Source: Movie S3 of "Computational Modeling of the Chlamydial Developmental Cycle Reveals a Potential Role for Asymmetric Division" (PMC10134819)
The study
Chlamydia grows inside host cells in a membrane-bound compartment, the inclusion. It has a replicating, noninfectious form (reticulate body, RB) and an infectious, nonreplicating form (elementary body, EB). The authors use paired fluorescent promoter reporters, live imaging and computer simulations to ask how one form gives rise to the other.

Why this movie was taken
To follow individual RBs over time. Cos-7 cells were infected with C. trachomatis L2 strain L2-BMELVA; no drug treatment is mentioned. Green is euoprom-mNG(LVA), mNeonGreen with a degradation tag (fluorescent half-life about 30 min), used to mark RBs. Red is hctBprom-mKate2, without that tag, used to mark EBs, locate the inclusion and monitor development. Left panel: green only; right panel: green and red merged. Live epifluorescence, 40x/0.6 NA dry objective, one image every 15 min from 24 to 60 h postinfection (hpi, printed at lower right). The file has more frames than time points, so some repeat or are interpolated. No scale bar is visible in the frames supplied.

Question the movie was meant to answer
How do individual green-labelled bacteria within an inclusion behave over this period?

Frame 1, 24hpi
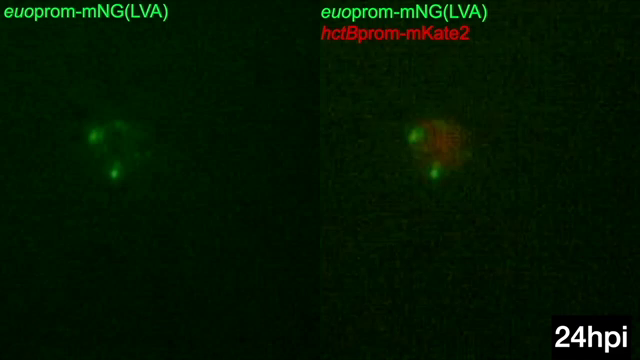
The host Cos-7 cell, itself unlabelled, carries a Chlamydia inclusion, a vacuole in which the bacteria live on host nutrients. An infecting EB normally turns into an RB, the RBs multiply, and some progeny then leave the RB program, pass through a nondividing intermediate form, compact their DNA with histone-like proteins such as HctB, and become EBs. In L2, *hctB* reporter signal starts near 22 hpi, and cells take roughly 8 to 10 h to go from the early-late *hctA* stage to *hctB* (PMC7567582). The inclusion must therefore keep dividing RBs while it builds up infectious EBs. The movie asks whether individual RBs persist while producing EBs, or are themselves used up by conversion. The degradable mNeonGreen makes that testable: with a half-life near 30 min, a cell stays bright only while its *euo* promoter keeps working, whereas stable mKate2 accumulates as a record of *hctB* expression.

At 24 hpi this inclusion already holds both programs. *euo* activity is concentrated in two bright foci at the inclusion's edge, with fainter spots around the rim, while weak, diffuse *hctB* signal fills the interior, so some cells probably left the RB program many hours earlier. The peripheral position would fit the proposal that RBs grow in contact with the inclusion membrane (PMC2254404). Each focus may be one RB or a few unresolved ones; this dry objective cannot tell.

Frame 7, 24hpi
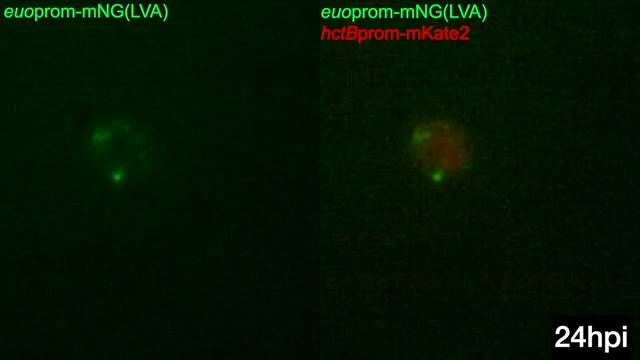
Both *euo*-active sources remain at the inclusion's edge after what is probably a single 15-min imaging step, since the clock still reads 24 hpi. The lower one stays compact and bright, while the upper one has dimmed and spread into an elongated patch reaching inward.

A group of RBs, or two daughters after division, may be shifting apart there, but a tilt or small focus change would look the same. Loss of *euo* expression alone is a weaker explanation: with a half-life near 30 min, 15 min without synthesis would leave about 70% of the mNeonGreen and would not reshape the patch. For the same reason, the lower focus's persistence does not yet prove continuing *euo* activity; it must stay bright over several half-lives.

Late-stage cells still occupy the interior. Their *hctB* signal now looks more central, with faint *euo* signal around the rim, probably reflecting rearrangement or focus more than new EB formation in so short a time.

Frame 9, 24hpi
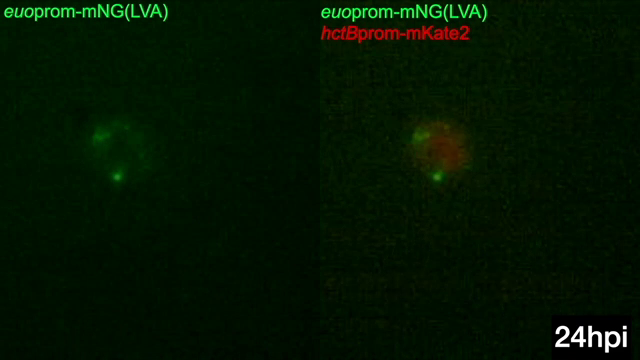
The bacteria show no detectable change. Both *euo*-active RB sources keep the same position and shape at the inclusion's edge, the upper still elongated and the lower still compact, and *hctB* signal from the late-stage cells fills the same part of the interior.

The match is so close, down to the faint *euo* spots around the rim, that this is probably the same time point shown again, with the clock still at 24 hpi. The stillness therefore says nothing about how mobile the RBs are, and the steady brightness cannot count as evidence that the *euo* promoter is still working, because the tagged mNeonGreen may have had no time to decay. Whether the elongated upper source is a pair of RBs separating also remains open.

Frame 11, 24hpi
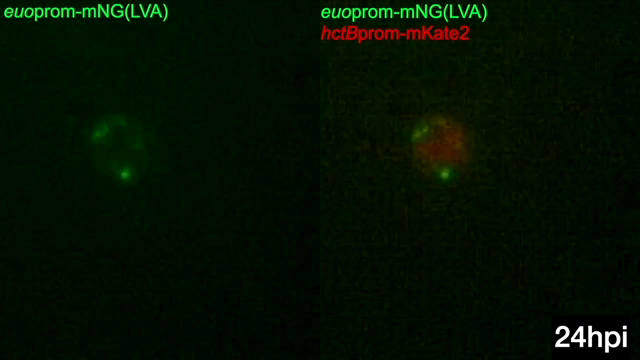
The upper *euo*-active source now looks like a small group of RBs rather than one cell. Its single patch, which had reached inward, has become at least two small foci lying along the inclusion's edge. Division could have produced the group, but L2 RBs take roughly two hours to double in other work. Over what is probably one 15-min step, the cells more likely shifted or came into better focus than divided.

The lower RB source stays compact and bright against the rim, moving little relative to the inclusion. If this is the second real imaging step, about one mNeonGreen half-life has passed, so a silent *euo* promoter should have left it at roughly half brightness. It shows no obvious loss of that size, which hints at continuing expression, though focus changes make this weak evidence.

The *hctB*-expressing cells now fill the interior more evenly, probably through rearrangement or a changed focal plane. Both RB sources remain peripheral, next to this late-stage population.

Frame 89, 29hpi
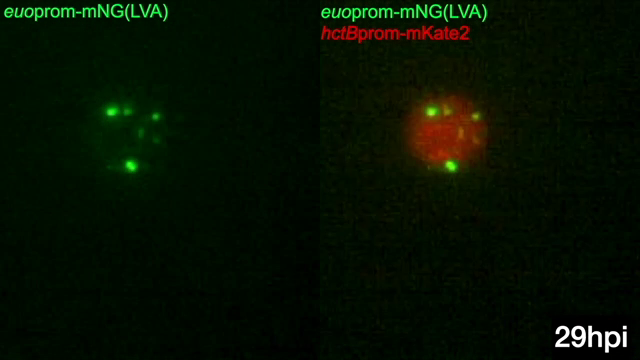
The lower RB source keeps its *euo* promoter working while a weaker *euo*-active cell beside it leaves and becomes a small group. Protein made at 24 hpi would have fallen to roughly 0.1% after about ten half-lives, yet the lower source more than doubles in brightness at the rim, which settles the earlier doubt about continuing expression. It also elongates between 27 and 28 hpi, as a dividing RB would.

Near 25 hpi a faint focus becomes distinct just inside this source. It crosses the interior in projection, brightens about threefold by 27 hpi, and by 28 hpi has resolved into two foci that draw apart near the far rim. A daughter or neighbouring RB that grew and then divided would fit, since L2 doubles in about 1.8 h (PMC5752669), but separation of unresolved cells is possible. The original upper source meanwhile dims, through lower *euo* activity or defocus, while a faint neighbour along the rim brightens severalfold and becomes the second bright source.

The inclusion's projected area grows about 1.6-fold and *hctB* intensity nearly triples, so late-stage cells accumulate. Because *hctB* lags departure from the RB program by many hours, these cells were probably produced largely before or early in the movie. The lower source has not become the cluster of five or six that unrestricted doubling predicts, so probably some progeny leave the *euo* program, although dim or out-of-focus RBs could be missed.

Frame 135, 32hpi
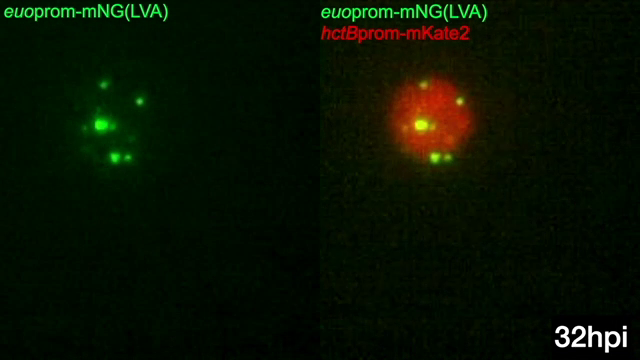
The lower RB source appears to shed a weaker neighbour while keeping its own *euo* promoter active. It was compact through 30 hpi, broadened, and by 31 hpi had a small, dimmer focus beside it, which separated slightly along the rim by 32 hpi. Division with unequal outcomes would fit: one cell stays strongly *euo*-active while the other begins switching off. Polarized budding, described for RBs (PMC4978491), could also give a smaller daughter, although 3D electron microscopy found near-equal daughters (PMC5752669). A dim RB drifting into view remains possible. Its yellowish look in the merge is not evidence of *hctB* activity, since late-stage cells' glow overlaps it.

The bright upper source also persists for five to six mNeonGreen half-lives, so it too must keep making reporter. It shifted inward in projection, was briefly two-lobed near 31 hpi, and now touches a faint companion. That companion was already a separate weak focus by about 30.5 hpi and the bright source moved toward it, so it was not visibly shed from that source. The bright source may still touch the membrane above or below the focal plane.

*hctB* signal keeps rising, yet the few bright RB sources have not multiplied into many, consistent with progeny leaving the *euo* program.

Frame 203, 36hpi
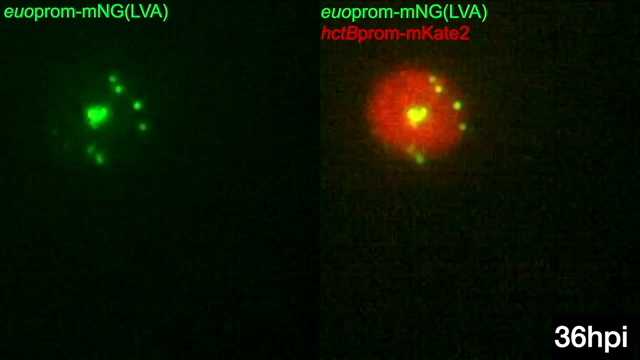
The two faint companions seen at 32 hpi behave as separate RBs with active *euo* promoters, which argues against my earlier idea that the lower one was switching off. The lower companion apparently travels along the rim to the inclusion's side, while the inner one leaves the bright upper source, brightens and ends near another peripheral RB. Four hours is about eight mNeonGreen half-lives, so inherited reporter would have largely vanished. Because neighbouring foci do not all shift the same way, simple rotation of the inclusion cannot explain the spread.

The bright source broadens into a lobed patch, probably several unresolved RBs produced by division that stayed together. The lower parent-like source stays bright until about 35 hpi, then dims beside a faint neighbour; falling *euo* activity or defocus could explain this.

The inclusion enlarges as *hctB* signal strengthens, so RB persistence and modest RB increase accompany EB accumulation. Individual RB-to-EB conversions remain unresolved.

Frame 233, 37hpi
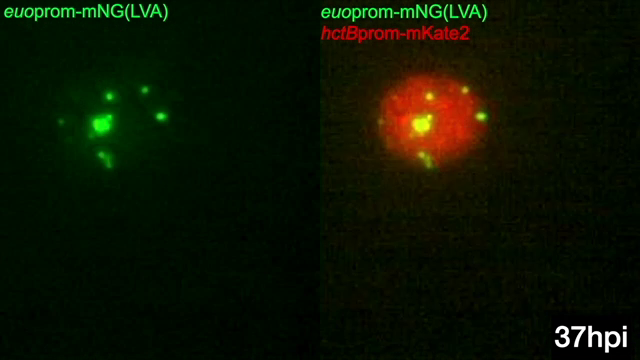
The RBs rearrange individually over about 1.75 h while keeping their *euo* promoters active. The two upper RBs separate steadily, one lying farther inward in projection and the other shifting along the rim, while two RBs at the inclusion's side approach until they form one bright focus. Divergence in one pair and convergence in the other argue against simple rotation; local crowding and membrane movement probably contribute, as may the inclusion's change to a more oval outline.

The side pair's merger lowers the number of foci without showing that an RB matured: the two probably touch or overlap in projection, since neither faded first. Conversely, a small focus becomes distinct beside the bright cluster, which could be a daughter or an RB already in the group.

The dim lower pair persists for between three and four mNeonGreen half-lives, in which a silent promoter would cost about a tenfold loss. Instead the inner member brightens and the outer one dims only slightly, so both are still making reporter. *hctB* signal still fills the inclusion, with no clear rise over this interval.

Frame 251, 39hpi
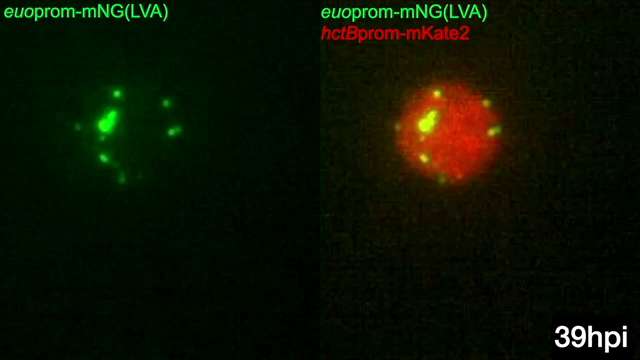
The RBs keep their *euo* promoters active while shifting individually at the inclusion's edge. The focus formed when two side RBs converged stays compact at first, then resolves again into two, which change orientation but remain close. That supports my reading that the merger was contact or overlap in projection, with neither RB lost to maturation. A division there cannot be excluded, because identities were lost while they overlapped.

The lower pair separates: one RB becomes compact and brighter, and the other stays faint at the rim. The brightening favours continued *euo* activity in the first; the second may be expressing weakly or lie out of focus.

The bright cluster stretches into a lobed, elongated group, its small attached focus first standing out and then blending back in. Growth or division would fit, but so would rearrangement of RBs already there.

The inclusion rounds up, which may contribute to the RBs' movements. *hctB* signal shows no clear rise, and no RB visibly converts to an EB.

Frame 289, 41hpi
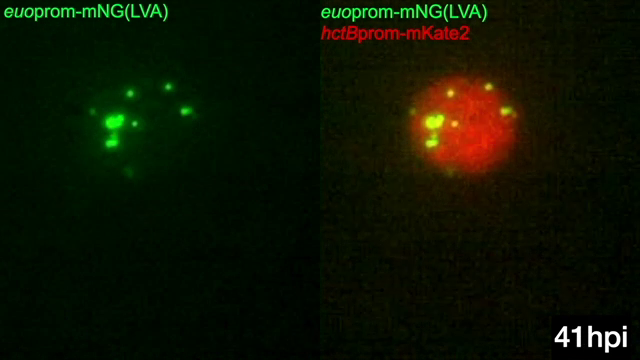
The bright RB cluster releases a small *euo*-active cell. This cell first shows as a bump on the cluster's inner side, separates before 40 hpi, then stays nearly still over the *hctB*-positive interior. It may be a daughter leaving after division or a group member drifting free. Its signal persists for roughly three mNeonGreen half-lives without obvious decline, so it probably keeps its promoter on and is not yet converting to an EB. It looks internal in projection but may touch the membrane above or below.

The lower RB moves toward the cluster, widens into a two-lobed shape and brightens, as a growing or dividing RB would, though two adjoining cells could look the same. A weaker focus now lies between it and the cluster.

The side pair shifts along the rim while separating and realigning, then becomes one bright focus with a faint outer neighbour. Overlap or defocus explains this better than maturation.

The other peripheral RBs persist, and *hctB* signal shows no clear rise.

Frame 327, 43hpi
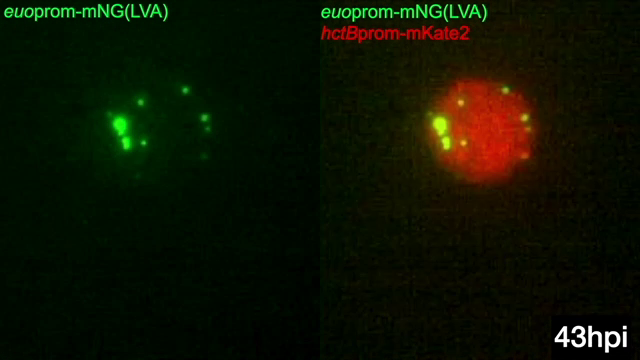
The side RBs behave as persistent cells that spread along the inclusion membrane. The pair that had overlapped soon separates again, supporting overlap over maturation. A third, fainter focus appears beside the outer RB between 41 and 42 hpi, briefly runs together with it, then moves away along the rim. It could be a daughter or a dim RB coming into view; its reddish cast in the merge may simply be overlapping late-stage glow.

The lower two-lobed RB source turns until its long axis follows the rim and touches the bright cluster, which becomes more compact and shifts outward. That brings them together by rearrangement, with no clear new division.

The small RB released before 40 hpi stays bright for about eight mNeonGreen half-lives, strengthening the case that its *euo* promoter is on. It no longer stays put, and now lies beside the lower RBs. The faint lowest focus nearly disappears, through *euo* shutoff or defocus. *hctB* signal shows no clear rise, so no conversion can be assigned.

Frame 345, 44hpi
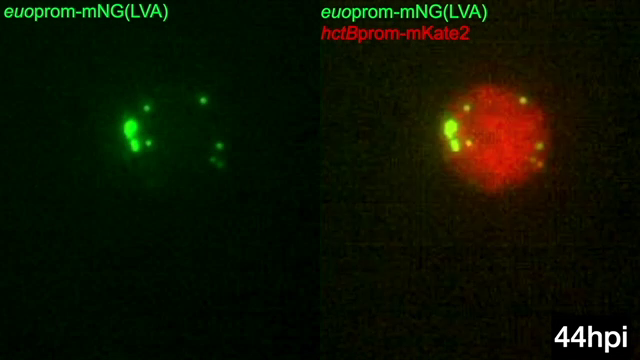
The RBs keep their *euo* promoters active while neighbours on the inclusion's far side regroup. The faint third RB, which had moved away along the rim, comes back toward the other two until all three lie in a short row. The middle RB then briefly merges with the brighter one, and by 44 hpi it lies beside the faint RB instead. Because partners swap while the bright cluster opposite stays in place relative to the inclusion, local jostling among crowded EBs, or RBs sliding along the membrane, explains this better than rotation. No division is needed, though identities are uncertain during the overlap.

The bright cluster and the lower RBs remain in contact. The small RB released before 40 hpi is still beside them after about ten mNeonGreen half-lives, so it remains *euo*-active rather than maturing. The faint lowest focus is no longer detectable, leaving shutoff or defocus unresolved.

*hctB* signal still fills the inclusion without a clear overall rise, and no individual conversion is visible.

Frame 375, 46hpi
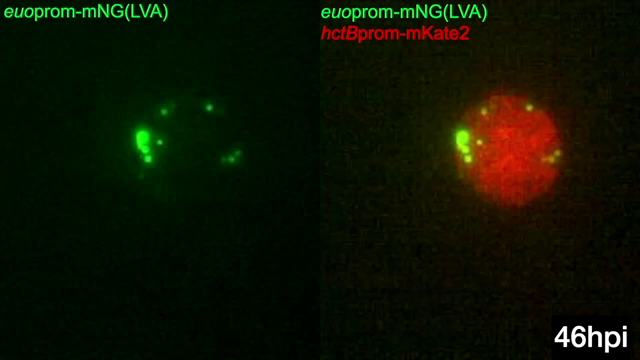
The lower RB source next to the bright cluster resolves into two *euo*-active cells. It lengthens along the rim through 45 hpi, and by 46 hpi one compact focus abuts the cluster while another lies just beyond it. Division of an RB fits the order of elongation, then separation. However, this source already looked two-lobed near 41 hpi, so two adjoining RBs may simply have moved apart. Either way, both keep strong reporter signal, with no sign that one daughter is leaving the *euo* program.

The far-side trio regroups again: one RB parts from the other two along the rim by 45 hpi, then all three return to a short row. The two upper RBs meanwhile draw steadily closer. These opposing movements again point to local rearrangement rather than rotation.

The small RB released before 40 hpi has now persisted for about fourteen mNeonGreen half-lives, so it must still be making reporter. Inclusion size and *hctB* signal show no clear change, and no conversion is visible.

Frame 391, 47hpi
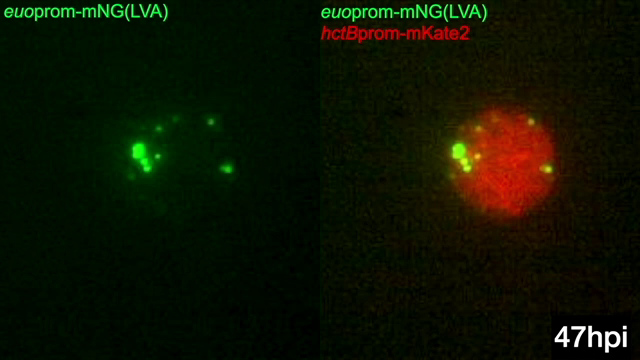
The RBs keep *euo* on while rearranging locally over roughly two mNeonGreen half-lives. The far-side trio closes up from a row into one bright focus, briefly lengthens into two lobes, then ends as a bright focus with a faint neighbour. Since these cells have overlapped and separated before, contact or stacking in projection explains the lower count better than maturation.

The two lower RBs beside the bright cluster also run together, separate, then touch again. This reversibility weakens last interval's separation as evidence of division.

Near the upper RB, a faint *euo*-positive neighbour moves apart along the rim as the RB itself dims somewhat. Unequal division could produce this, but the neighbour was already faintly visible, so defocus or separation of existing cells is equally plausible.

A weak focus is again visible at the rim below the cluster. If it is the one I lost by 44 hpi, defocus or weak expression fits better than *euo* shutoff.

*hctB* signal shows no clear change, and no conversion is visible.

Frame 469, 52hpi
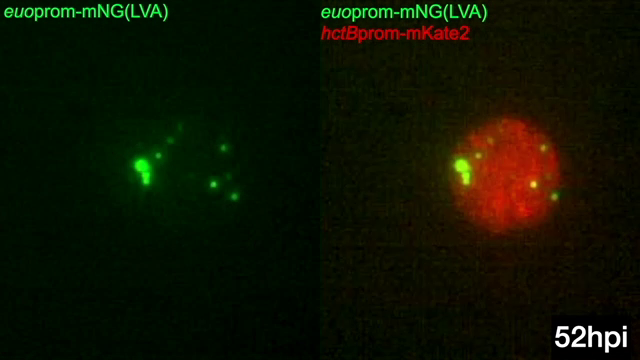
The persistent RBs keep *euo* on while spreading and rearranging. Over about ten mNeonGreen half-lives, the bright cluster, its two lower neighbours, the small RB released before 40 hpi and the far-side RBs all stay bright, which requires new reporter synthesis.

The far-side focus lengthens, then resolves by late 48 hpi into two RBs that separate steadily. One stays at the rim while the other moves inward in projection and becomes prominent; by 52 hpi a faint neighbour is visible. This supports my view that 47 hpi showed overlap, not maturation. The lower pair pivots, lines up along the rim, then closes up again, without clear division.

Several other RBs drift in the same rotational direction around the inclusion. Earlier I discounted simple rotation; shared turning probably contributes here, but the cluster does not follow, perhaps because it is held at the membrane. The two upper RBs dim, and the weak focus below the cluster is lost again, through lower expression or defocus. The inclusion enlarges slightly, but *hctB* signal does not clearly rise.

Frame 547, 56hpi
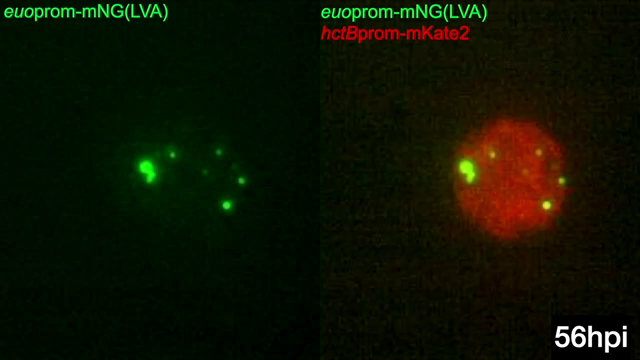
The RBs keep *euo* on while changing places locally. Four hours is about eight mNeonGreen half-lives, so inherited reporter would fall below 1%, yet the bright cluster and the main far-side RBs stay bright.

The far-side pair exchanges order, mostly by 54 hpi: the inner RB moves outward to the rim and ends brighter, while its neighbour slides along the rim the opposite way. These opposed paths show that the shared turning I invoked last time cannot explain this pair; movement along the membrane or jostling by packed EBs probably does.

The lower RBs close up against the bright cluster, forming one lobed mass without clear division. Above it, two RBs draw together until nearly one focus remains by late 55 hpi, probably through overlap; a third, already dim, is lost through low expression or defocus. A weak internal focus becomes clear near 52 hpi and persists to the end of this interval, about eight half-lives, suggesting low continuing *euo* activity.

The inclusion's projected area grows by about a tenth while *hctB* intensity within it falls by about a tenth, leaving the total nearly level. Late-stage cells are probably spreading into a larger volume without much net gain in mKate2, although bleaching could hide continued synthesis. No conversion is visible.

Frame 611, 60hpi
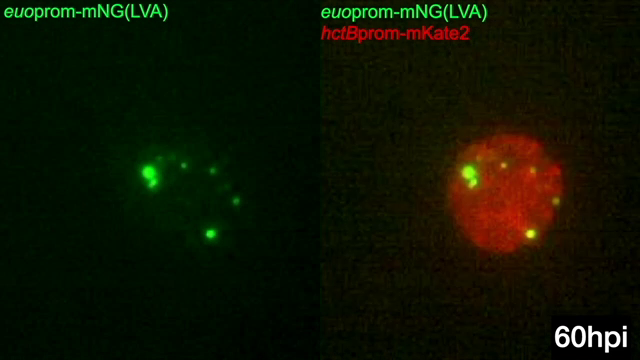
The brighter RBs keep *euo* on to the end of the movie: over seven to eight mNeonGreen half-lives, the bright cluster persists and the main far-side RB holds its signal. The cluster is near display saturation, so only large changes in it would show. Its lower lobe turns slightly and by 60 hpi stands out as a distinct focus, through division or simply rearrangement of touching cells.

The main far-side RB slides along the rim. Its dimmer neighbour closes on it near 59 hpi, then parts again, while the two upper RBs, also dimmer, draw together mostly in the last hour. These uneven movements again suggest local jostling. Beside the cluster, near the rim, two or three weak foci become distinct by about 57.5 hpi and last to the end, four to five half-lives. They could be daughters of the cluster with low *euo* activity or RBs entering focus.

The weak internal focus fades from view after 58 hpi, through *euo* shutoff or defocus. Conversion cannot be judged from its *hctB* signal, because that normally follows the *hctA* stage only after 8 to 10 h (PMC7567582).

Across 36 h, a few *euo*-active sources persisted and increased only modestly as the inclusion filled with *hctB*-expressing cells. That fits RBs dividing to retain an RB while other progeny mature, though asymmetric division itself was not resolved.

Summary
Chlamydia* must keep dividing RBs while making infectious EBs in one inclusion. At 24 hpi two bright *euo*-active sources sat at the inclusion's edge, with weak *hctB* signal inside. One source brightened, the other dimmed, and by 29 hpi about half a dozen foci were visible, including a cell that had appeared beside the lower source, crossed the inclusion and resolved into two. By 38-42 hpi ten to twelve foci could be resolved, including lobes of a bright cluster, and the number then stopped rising. *hctB* intensity rose about fivefold by 36 hpi as the inclusion more than doubled in projected area. Afterwards the area grew by roughly another half while *hctB* intensity fell by about 30%, so total signal stayed nearly level from about 42 hpi. By 60 hpi about six clear foci and three or four weak ones remained. Because mNeonGreen halves about every 30 min, RBs seen over many hours must have kept the *euo* promoter working. The likely system is a small RB population that divides, retains RBs and contributes other progeny to the maturing population. The movie shows persistence and *hctB* accumulation, but not the divisions linking them.

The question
The movie answers partly. Individual *euo*-active RBs, or small unresolved groups, persist for hours, mostly near the inclusion's edge, while late-stage cells fill the interior. The clearest case is the small RB that left the bright cluster near 39 hpi: it stays a separate focus until about 53 hpi, some 28 reporter half-lives and several doubling times, without building a visible cluster or losing *euo* activity. The steady number of foci alone does not decide between models, because the study's direct-conversion simulation also holds RB numbers steady by matching division to conversion. What separates the models is the fate of individuals, which are transient in that simulation and persist in the asymmetric-production one. The long-lived foci favour the latter. They do not prove it: overlap, focus and lost identities prevent secure lineages, an RB that simply stopped dividing would also persist, and *hctB* trails the *hctA* stage by 8 to 10 h (PMC7567582), so this reporter pair leaves intermediate cells largely unseen.

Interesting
First, RBs stay mostly peripheral, and the bright cluster often holds its place while others move. Membrane attachment might help maintain RB identity, or packed EBs may simply push RBs outward; the study's asymmetric simulation, drawn without a membrane, also leaves some persistent RBs at the edge. Peripheral location in projection is fairly clear; its cause is not. Confocal imaging with an inclusion-membrane marker, then disrupting attachment, would test this.

Second, the foci are few. 3D electron microscopy in HeLa cells counted about 263 RBs per inclusion at 32 hpi (PMC5752669), against about ten foci here. The bright cluster may hold several retained sisters, dim RBs may be lost in the haze, or this inclusion may be sparse. I am confident of the small number, not the explanation. Super-resolution imaging with membrane and DNA labels could count the cells.

Third, *hctB* signal levels off and total *euo* signal falls by about a quarter or more after 40 hpi. Production may slow as nutrients run short, but the *hctA* inclusion filmed in the same study keeps gaining *hctB* signal to 60 hpi, and other work found a linear rise until lysis (PMC7567582). The plateau may therefore be particular to this inclusion or reflect mKate2 bleaching. My confidence in slowing is low. Genome counts, infectious-progeny assays and lower light doses would separate these.

